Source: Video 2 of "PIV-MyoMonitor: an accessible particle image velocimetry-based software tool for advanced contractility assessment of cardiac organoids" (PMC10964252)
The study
The authors write software that measures motion in videos of heart models grown from human induced pluripotent stem cells. It matches the image pattern in small windows between consecutive frames and calculates how far and how fast each has moved.

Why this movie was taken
It is an example of the software's heatmap output for one cardiac organoid. No drug treatment is mentioned for it; the cell line is not stated. This is a calculated map, not a direct image, and there is no fluorescent marker. Colour gives the size of the local displacement velocity, from dark purple (0) through blue, green and yellow to dark red (above 300); the bar has no printed unit. Single panel, with the frame number printed above. Frame interval and spatial scale are not given.

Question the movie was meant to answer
Where in the organoid is motion detected, how strong is it, and how does it change over time?

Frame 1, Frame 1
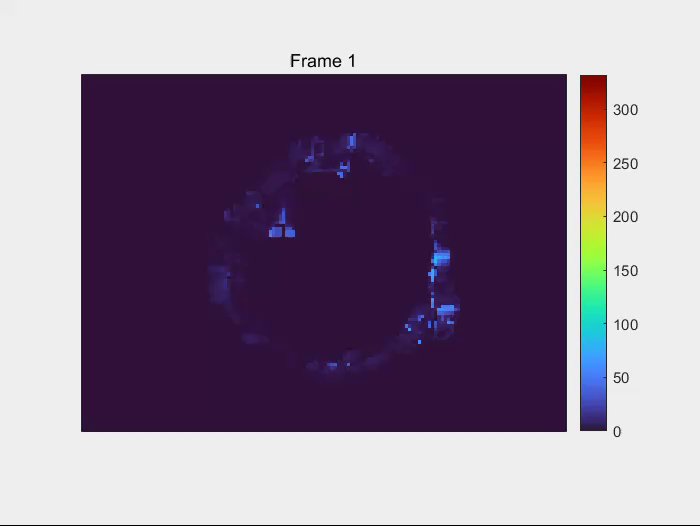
This cardiac organoid is a ball of tissue grown from human induced pluripotent stem cells, in which cardiomyocytes contract, usually alongside stromal and other supporting cells. In such tissue generally, pacemaker-like cells fire spontaneously and the action potential spreads through gap junctions. Calcium enters through L-type channels and triggers further release from the sarcoplasmic reticulum, so myosin pulls on actin and the sarcomeres shorten; calcium reuptake then lets the tissue relax. Each beat should therefore give a burst of motion as the tissue shortens and another as it recoils, with slower intervals between. The movie asks where, how strongly and when the organoid moves; because the map reports speed without direction, it cannot by itself separate shortening from recoil.

At this moment the organoid is probably settling at the end of a beat that began before the recording. In the companion bright-field video of the same organoid, the edge moves by about 4 µm here and draws slightly inward from an outline a little larger than its resting one. On the map most of the moving rim reads about 5 to 10, while two spots on one flank reach roughly 50 to 80. One of them is a small tissue protrusion that visibly swings in the bright-field video, so these patches are not simply mismatched image windows. The interior reads zero, but this doesn't prove that its cells are quiescent: the body is about 0.9 mm wide and looks black, with almost no texture to track.

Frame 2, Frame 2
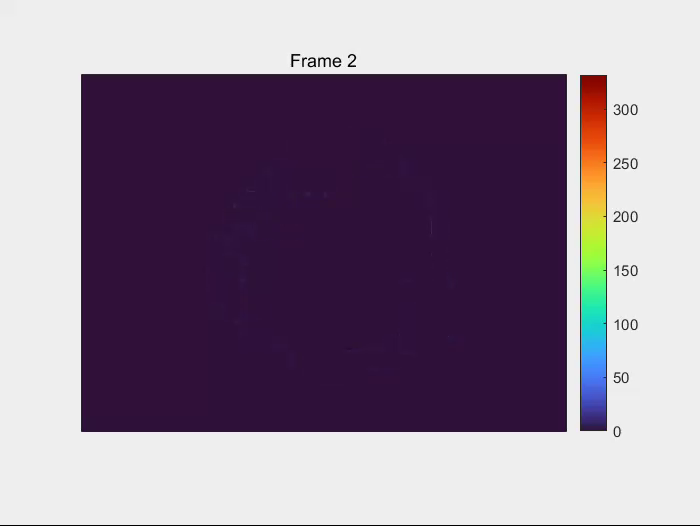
The organoid has probably not come to rest; it is still settling from the earlier beat, and this map simply contains no motion. The slow movement around its rim and the faster patches along one flank all drop to about zero within a single frame. In the companion bright-field video the edge does not move at all across this interval, after shifting by about 4 µm in the one before, and it is still about 2 µm from its resting outline. Muscle relaxing as calcium is cleared and cross-bridges detach should slow gradually rather than stop everywhere at once, so a repeated source image is the likelier cause.

The loss of the flank patches therefore says nothing about whether the protrusion there was twitching on its own. They were most likely part of the settling movement of the whole body. This frame should not be counted as diastole.

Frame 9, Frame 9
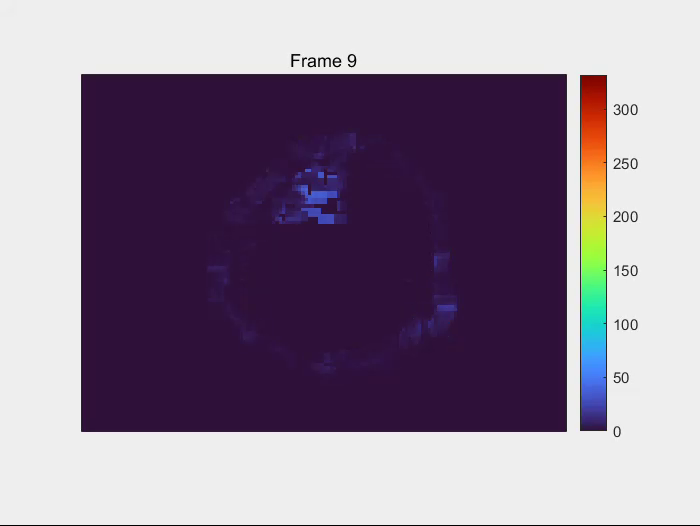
The organoid is starting to move again, probably at the onset of a contraction. After frame 2 its residual motion returned faintly in frame 3, mainly at the upper rim and the lower right flank, was weaker in frame 5 and was almost gone by frames 7 and 8. That decline suggests the tail of an earlier movement, probably slow relaxation as calcium is pumped back into the sarcoplasmic reticulum. The quiet interval around frames 7 and 8 is real rest: in the companion bright-field video the edge moves by less than about 0.1 µm per frame there.

Now much of the rim moves within one frame, mostly at about 5 to 17, as expected if gap junctions couple the cardiomyocytes, though stiff tissue dragged by a contracting region would look similar. In the bright-field video the lower edge begins to draw inward while the upper left edge pushes outward, by about 2 µm, so the body shifts as it starts to shorten. The fastest area, roughly 20 to 38, lies over the opaque interior below the upper rim, where there is little texture to follow. It is probably a mismatch rather than a mobile region, and it need not mark the pacemaker.

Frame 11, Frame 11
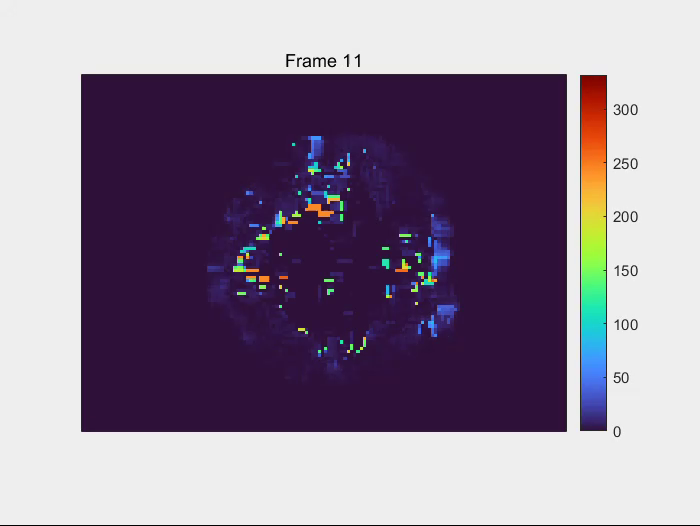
The organoid is in a fast phase of its beat and probably passes through peak shortening inside this one interval. In the companion bright-field video the lower edge had just begun to draw inward and the upper edge to rise. After this interval the upper edge has come most of the way back, the right flank has moved past its resting position and the left side bulges outward, so shortening and much of the recoil are folded together. Frame 10 was blank because its source image was repeated, so this map may span more time than one ordinary step. In cardiac tissue generally, cross-bridge force rises as calcium is released and gives way to elastic recoil as calcium is cleared.

The right flank moves as continuous patches at roughly 35 to 70, and slower motion is detected around most of the periphery. The tissue probably did not reach the isolated values of 150 to 250 farther in. They sit beside windows near zero over opaque tissue, and the faint compression pattern of the interior also changes at this step. With activity on all sides in one map, no spreading wave or pacemaker site can be identified.

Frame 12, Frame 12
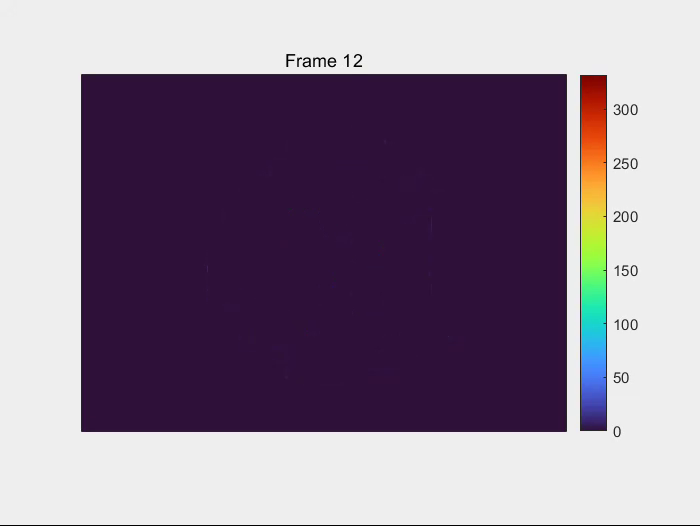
The organoid has probably not stopped; it is still part-way through the recoil that frame 11 captured, and this map hides it. The flank tissue, moving at roughly 35 to 70 in frame 11, and every other region read about zero one frame later. A true halt is possible where cross-bridge force balances elastic load, but cardiomyocytes in different regions usually reach that point at slightly different times, so some slow motion should remain.

The companion bright-field video instead shows the edge in exactly the same place at the start and end of this interval, while its left side still bulges several micrometers beyond the resting outline. That points to a repeated source image. The next map that moves may therefore combine two intervals and overstate speed, and this blank cannot be used to time peak shortening.

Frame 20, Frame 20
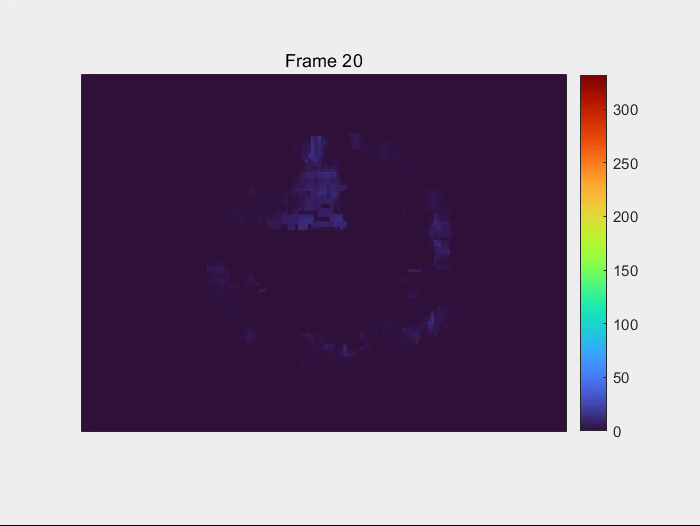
The organoid has finished one beat, rested, and is now beginning the next contraction. Its rim was still moving in frame 13, at no more than about 28, faded through frame 14 and left only faint patches by frame 15. In the companion bright-field video this is the body settling back to its resting outline, as expected when calcium has been pumped back into the sarcoplasmic reticulum and the last cross-bridges detach. From frames 16 to 19 neither the map nor the bright-field edge shows measurable movement. Four still frames after a gradual decline are good evidence for diastole.

Now the upper region, both flanks and the lower rim move together, slowly, at about 5 to 18. The edge shifts by only about 1 µm in the bright-field video, away from its resting position. That fits the first shortening after a new action potential has spread through coupled cardiomyocytes, and rules against recoil, because the body was already at rest. The inward-reaching upper patch resembles frame 9's, but it lies over opaque tissue and its straight, blocky edges reflect the analysis windows.

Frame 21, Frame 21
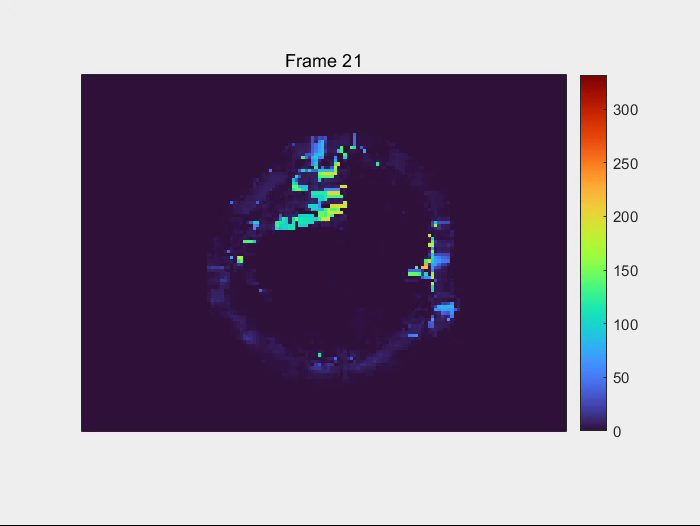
The organoid is now in the upstroke of a contraction, accelerating from the slow onset in frame 20. In the companion bright-field video its lower edge draws inward by roughly 7 µm and its upper left edge pushes outward, with a typical edge shift of about 6 µm, so the body tilts or slides as well as shortens. Its projected area falls by only about half a percent. In cardiac tissue generally, this is the phase when calcium released from the sarcoplasmic reticulum recruits cross-bridges in coupled cells.

The rim moves as a nearly continuous ring, mostly at about 5 to 15, with two patches on the right flank and one at the top reaching roughly 50 to 80. Motion all around the periphery suggests one tissue-wide mechanical event rather than local twitching. The flank patch on the small protrusion matches a real swing of about 9 µm.

The values of about 100 to 230 in the inward-reaching upper region and along the right inner edge are probably mismatches. The upper region moved slowly one frame ago, and its fast strips now border near-zero gaps, an abrupt difference for connected tissue.

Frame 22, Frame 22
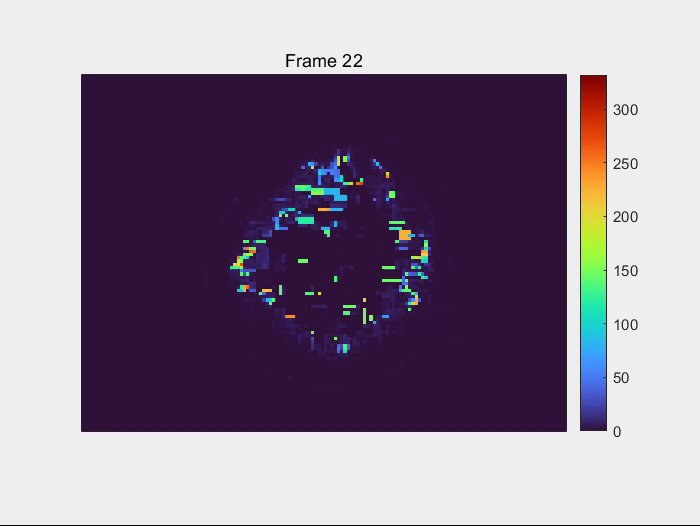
The organoid is probably held near peak shortening, and its tissue shows almost no real movement in this interval. In the companion bright-field video the body has reached its farthest position from rest, with the lower edge drawn in and the upper edge pushed out, and the edge stays there to within about 0.2 µm. A brief balance between cross-bridge force and elastic load could do this, but a repeated source image would look the same.

The outer rim of the map has fallen silent for that reason. The remaining outline looks about 20 percent narrower because only windows inside the opaque body still report values, not because the organoid has shrunk; its true projected area is only about half a percent below rest. Those isolated values of about 100 to 250, even across the previously silent core, appear where the bright-field image is black and its compression pattern changes at this step. They are almost certainly mismatches, not newly active cardiomyocytes, so this busy map should not be read as a strong contraction.

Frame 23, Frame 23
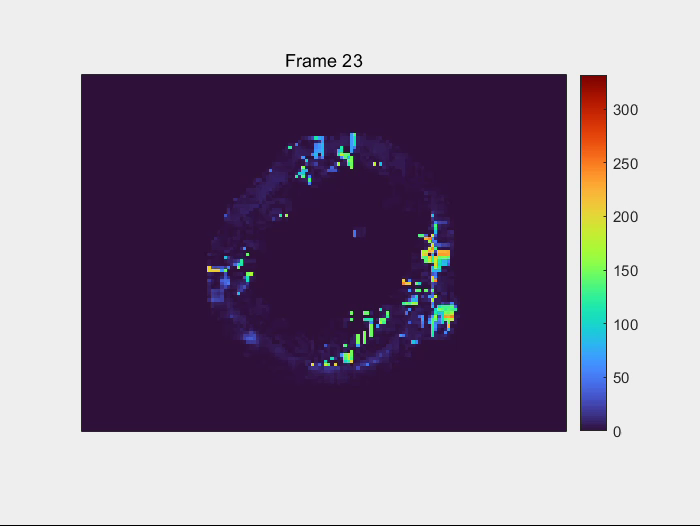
The organoid is recoiling quickly from peak shortening, in the largest real movement so far. In the companion bright-field video its edge moves by about 12 µm, with the upper edge dropping back and the lower edge pushing out. The body even overshoots, ending about 0.4 percent larger in outline than at rest. This fits cross-bridges letting go as calcium is cleared, so that stretched elastic elements and the tissue's own stiffness throw the body back.

Much of the rim reads only about 5 to 25, so the map understates this recoil, perhaps because windows at the edge also contain stationary surroundings. The outline of detected motion is wide again because the edge is moving again, not because the organoid re-expanded by a fifth.

The small protrusion on the lower right flank reads about 100 to 140, and it really swings by about 14 µm, so its speed is genuine even if it is only a passenger on the recoiling body. The values up to about 250 along the straight inner line above it are less trustworthy. The core's return to near zero supports mismatches there one frame ago.

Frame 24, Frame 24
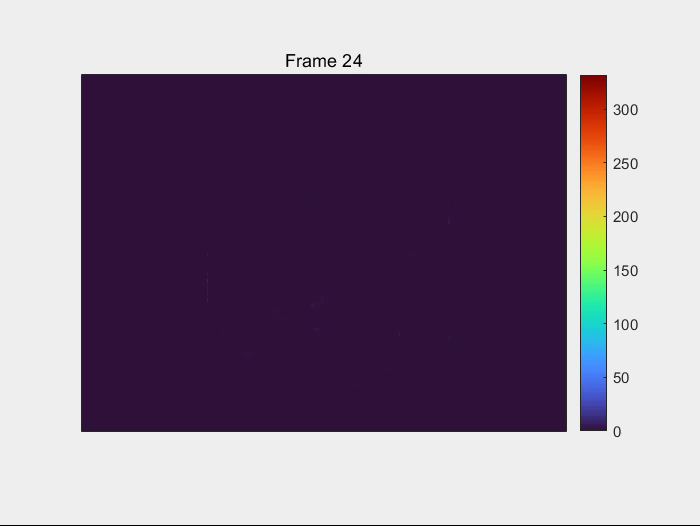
The organoid has probably just overshot its resting shape, but this blank map doesn't show how it stopped. All the rim movement of frame 23 and the fast flank patches have dropped to zero together. A real pause is plausible, because tissue thrown outward by recoil must come to a halt before it settles back.

However, the quiet map at frame 15 kept faint patches, whereas here even the probable mismatches have vanished. In the companion bright-field video the source image is unchanged across this interval, after an edge shift of about 12 µm in the previous one. A repeated source image fits that completeness best. The body is meanwhile caught off its resting position, about 0.4 percent larger in outline with its protrusion swung outward, so this frame shouldn't be counted as diastolic rest.

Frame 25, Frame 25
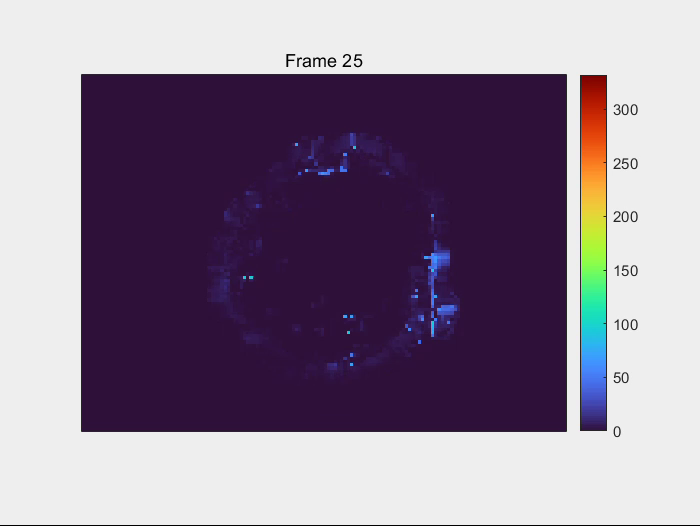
The organoid is settling back from the overshoot of its recoil, in the last part of this beat. In the companion bright-field video its edge moves by about 3 µm, mostly back toward the resting position, and its projected area falls from about 0.4 percent above rest to about its resting value. Elastic elements reaching equilibrium as the last cross-bridges detach could produce this small return; it is not a new shortening.

The rim moves mostly at below about 15, slower than in frame 23. The pattern of frame 1, with a slow ring and two faster flank patches, is nearly repeated here, which supports reading frame 1 as the same phase of an earlier beat. The right flank still outpaces the rest, at roughly 40 to 60, because the protrusion there swings back by about 5 µm. It may be a loosely attached bulge, but that is a guess. The straight line beside it recurs from frame 23 and probably marks an analysis boundary rather than a band of cardiomyocytes.

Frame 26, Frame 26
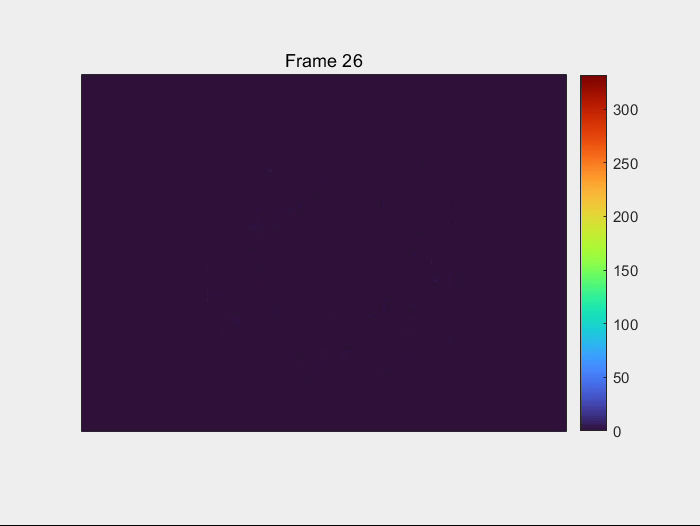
The organoid shows no movement in this interval, but this is probably not yet rest. The rim was settling at below about 15 in frame 25, so a real stop would need little further slowing as the last cross-bridges let go and the tissue reaches its resting length.

Against a sudden biological halt, the faster right-flank patches, at roughly 40 to 60, vanished in the same step as the slow rim, and so did the isolated probable mismatches. In the companion bright-field video the source image is unchanged across this interval, while the edge still sits about 1 to 2 µm from its resting outline. Another repeated source image, like the one at frame 24, explains this joint loss more simply. The straight line beside the flank disappeared too, as expected if it is an analysis boundary that shows up only when successive images differ. Frames 23 and 25 still support recoil followed by settling, but this blank doesn't reveal when it ends.

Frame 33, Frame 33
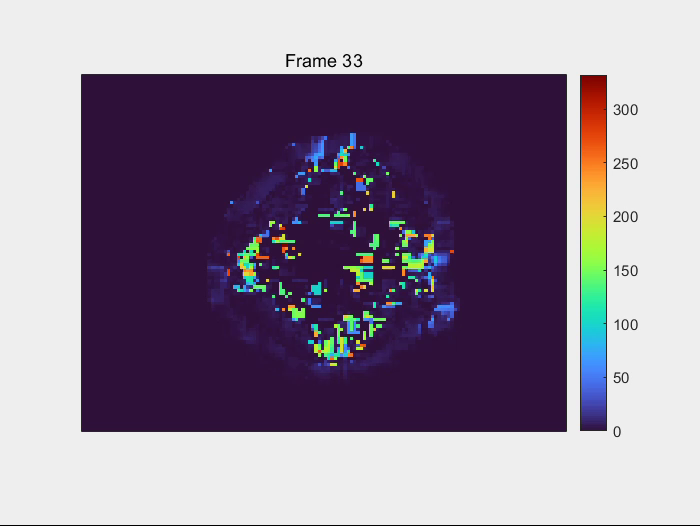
The organoid has come through a real pause and is now contracting again. Its remaining movement faded to faint traces at the upper rim and lower right flank in frames 27 and 28. It was then almost still through frames 29 to 32, apart from a few isolated core windows that are probably mismatches. The companion bright-field edge also slows to almost nothing by frames 29 to 31, which fits diastole; frame 32 looks like a repeated image and may hide the very start of this beat.

Motion then returns around the whole rim within one frame, as expected when a spreading action potential releases calcium in coupled cardiomyocytes. In the bright-field video the edge shifts by about 5 µm in the same pattern as in frame 21, lower edge inward and upper left edge outward, so this is shortening rather than recoil. The smooth outer rim reads below about 20, with upper and right-flank patches at roughly 40 to 70. Scattered inner values of 100 to 250 are probably mismatches, because they lie over black tissue, as in frames 11 and 22. Activity began at frames 9, 20 and about 33 with full returns between, so these are three separate beats.

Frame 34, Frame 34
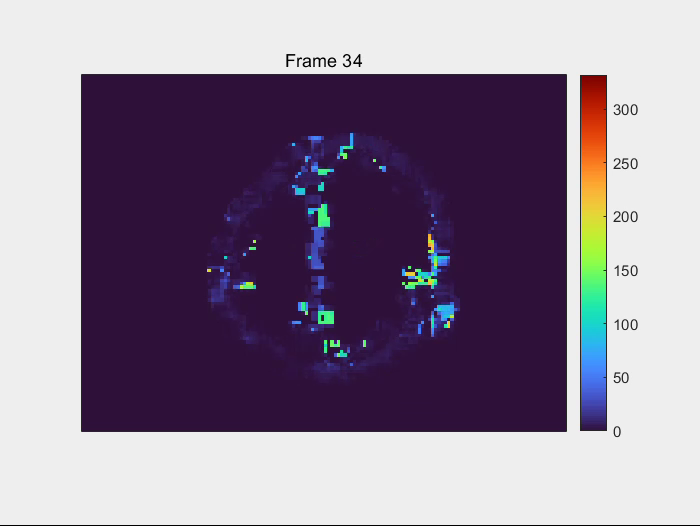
The organoid is already recoiling from the shortening seen in frame 33. In the companion bright-field video the edge reverses direction: the upper edge drops back, the lower edge moves out, and the projected area rises from just below rest to just above it. The typical edge shift is about 5 µm. This fits cross-bridges detaching as calcium falls, with elastic recoil carrying the body back. The rim on the map keeps reading as a slow, nearly complete ring, mostly below about 20, which shows why speed alone could not reveal the reversal.

The lower right flank reaches about 60 to 90, where the small protrusion swings outward by about 10 µm as the body moves back. Its repeated prominence suggests a protruding part that swings farther as the body deforms, or a more contractile one; neither makes it the pacemaker.

Most of the scattered fast core values vanished while the rim barely changed, which supports their being mismatches. A straight band at about 20 to 50 now crosses the core, with blocks near 130. It lies over opaque, textureless tissue and is probably an analysis or compression boundary, not a conducting tract.

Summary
A cardiac organoid beats when spontaneous action potentials spread through coupled cardiomyocytes, calcium release drives sarcomere shortening, and calcium reuptake allows recoil. Those steps are known from other work; this map shows only tissue speed. Direction below comes from companion bright-field videos of the same organoid.

The recording opens as one beat settles (frame 1) and then holds three full beats. The first begins in frame 9; frame 11 spans its peak and much of its recoil, and it settles by frame 15. The organoid then rests through frames 16 to 19. The second begins in frame 20, shortens in frame 21, stays near its peak in frame 22, recoils in frame 23 and settles in frame 25. After a pause around frames 29 to 31, the third shortens in frame 33 and recoils in frame 34. It settles in frames 36 and 37 and is nearly still by frames 38 to 43.

Sudden blanks at frames 2, 10, 12, 24, 26 and 35 are repeated source images, not rest. Frame 22's narrow outline is not shrinkage: the edge did not move.

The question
The map answers where well. Real motion follows the organoid's edge, most strongly at a small protrusion on the lower right flank. The core mostly reads zero because it is black and textureless in bright field.

Strength is less certain. Most of the rim reads below about 20; the protrusion reaches about 50 to 90 in most moving frames and about 100 to 140 during the recoil of frame 23. In bright field the edge shifts by about 5 to 12 µm in the main shortening and recoil steps, while projected area changes by only about half a percent, so the body tilts or slides more than it visibly shrinks. Isolated core values of 100 to 250 are mostly mismatches; they are widespread in frames 11, 22 and 33, where the source's compression pattern changes. They also inflate the average speed: the software's own trace, labeled in µm/s, is tallest at frame 33, and it puts the recoil of frame 23 inside a contraction peak.

Timing is regular. The edge repeats its positions every 23 frames, which is two beats, or about 11 to 12 frames each. Without a stated frame interval, the rate in beats per minute remains unknown.

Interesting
The protrusion outpaces its neighbors in frames 1, 11, 21, 23, 25, 33 and 34. I am confident it moves more, because it also swings visibly in bright field. It could be a more contractile bulge, or a loose appendage swung by the body; I favor the second, because it moves with the whole edge. Calcium imaging with direction-resolved tracking, then staining for cardiac troponin T, would separate these.

The core is silent while the rim moves. It could be dying or non-muscle tissue, or active muscle too opaque to track. Cell spheroids larger than about 500 µm tend to have a hypoxic core with necrotic cells (PMC11761550), and this body is about 0.9 mm wide, but opacity alone explains the map, so my confidence in a biological difference is low. Light-sheet calcium imaging of cleared or thin-sliced organoids, and sections stained for troponin and cell death, would test it.

The body overshoots its resting outline after shortening, by about 0.4 percent in area in the second beat, before settling back. This could be elastic rebound of tissue and its surroundings, or movement out of the focal plane that only looks like expansion; flat imaging is poorly suited to three-dimensional contraction (PMC10643565). My confidence in the overshoot in the image is high, but in its cause low. Faster imaging at several depths with simultaneous calcium would decide: true rebound should appear at every depth after calcium has fallen.

